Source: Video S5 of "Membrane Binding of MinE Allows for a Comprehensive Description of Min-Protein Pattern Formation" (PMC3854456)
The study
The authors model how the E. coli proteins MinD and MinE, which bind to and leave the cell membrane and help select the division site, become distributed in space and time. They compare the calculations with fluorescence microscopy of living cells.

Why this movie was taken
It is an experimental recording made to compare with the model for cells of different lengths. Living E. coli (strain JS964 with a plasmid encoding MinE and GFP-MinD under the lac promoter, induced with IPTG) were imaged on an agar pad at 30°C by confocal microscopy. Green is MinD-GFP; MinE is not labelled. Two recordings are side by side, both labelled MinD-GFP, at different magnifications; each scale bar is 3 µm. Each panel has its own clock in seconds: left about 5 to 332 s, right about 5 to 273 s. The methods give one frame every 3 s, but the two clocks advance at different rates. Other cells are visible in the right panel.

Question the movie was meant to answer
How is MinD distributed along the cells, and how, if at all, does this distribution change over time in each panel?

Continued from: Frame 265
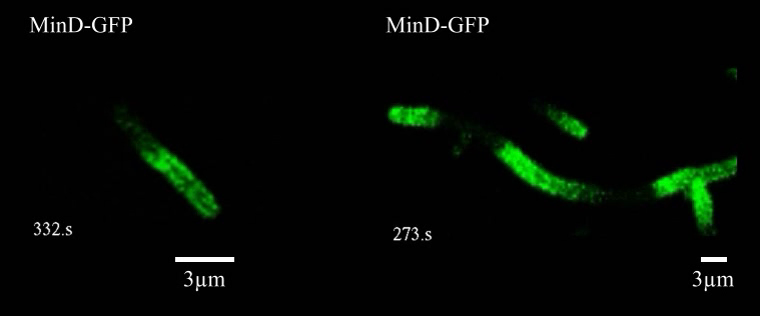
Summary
MinD binds the membrane, recruits more MinD, is released (by MinE in other work; unlabelled here) and rebinds elsewhere after nucleotide exchange. In the left cell, a little over 7 µm long, this cycle makes a travelling wave that always crosses from the same pole to the other, every 72–77 s. Zones leave the starting pole at about 5–18, 87–92, 161–166, 233–242 and 314–321 s. The rear edge then moves on at about 0.1 µm/s until the far pole empties near 66, 151, 226 and 295 s. The front instead pauses near midcell, then coats the far half almost at once. New zones form at the starting pole near 46, 120, 192 and 268 s, while the old one is still crossing.

In the filament, several MinD zones travel one way at about 0.2–0.3 µm/s by its scale bar. New zones form at the visible tip by 5 s and near 64, 125, 187–190 and 250 s, grow while anchored, then leave around 35–44, 98–105, 156–161 and 226–235 s. Each crosses the filament, stalls against a dim gap and collapses, with the last remnants gone near 25, 87, 156 and 218 s. The short neighbour instead swaps MinD between its two ends about every 30 s, with a fixed minimum at midcell.

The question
MinD sits in membrane-bound zones, and in both labelled recordings these travel directionally instead of alternating in place. The left cell shows this clearly: its zone leaves one pole by 92 s, lies beyond midcell by 129 s and shrinks into the other pole by 145 s, while the next zone starts at the first pole. Its first cycle is the least clear, with a partial minimum near midcell. The filament shows several such zones at once (74, 151, 213 and 273 s, with the frames between). The neighbour is a useful contrast, a true pole-to-pole oscillation.

Length changes how many zones fit, but the effect on pattern type is only partly answered: there is one cell of each kind and Min levels were not measured. The right scale bar is also doubtful. By it the filament is about 2 µm wide, against 1.1 µm for the left cell, so lengths and speeds there may be up to nearly twofold too large. The clocks run at different rates although both recordings show new images at the same pace, so periods should not be compared between panels.

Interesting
1. A travelling wave and a pole-to-pole oscillation occur in short cells of the same strain, and in the right panel the neighbour oscillates beside a filament with travelling waves. In other work a low ratio of MinE to MinD favours travelling waves (PMC12263437); plasmid expression could vary this ratio between cells. I am confident in the two patterns but not in the cause. Measuring MinD and MinE in many cells, with length, would test it.

2. The left cell and the filament keep one direction throughout: five launches from one pole and four completed launches from the filament tip. Differences in pole age, membrane or MinE could bias it, or an early chance event could fix it. Long recordings through division would show whether direction reverses or follows the older pole.

3. MinD beyond the filament's gap brightens as the end zone shrinks (about 74, 139 and 203 s), with nearly the delay expected of a wave passing on at the same speed. The regions may share cytoplasm, or be neighbouring cells in step by chance or contact. The filament also appears to lengthen, its tip moving out by over 1.5 µm. I am confident in the timing, unsure of connection. Membrane staining and photobleaching on one side would test it.

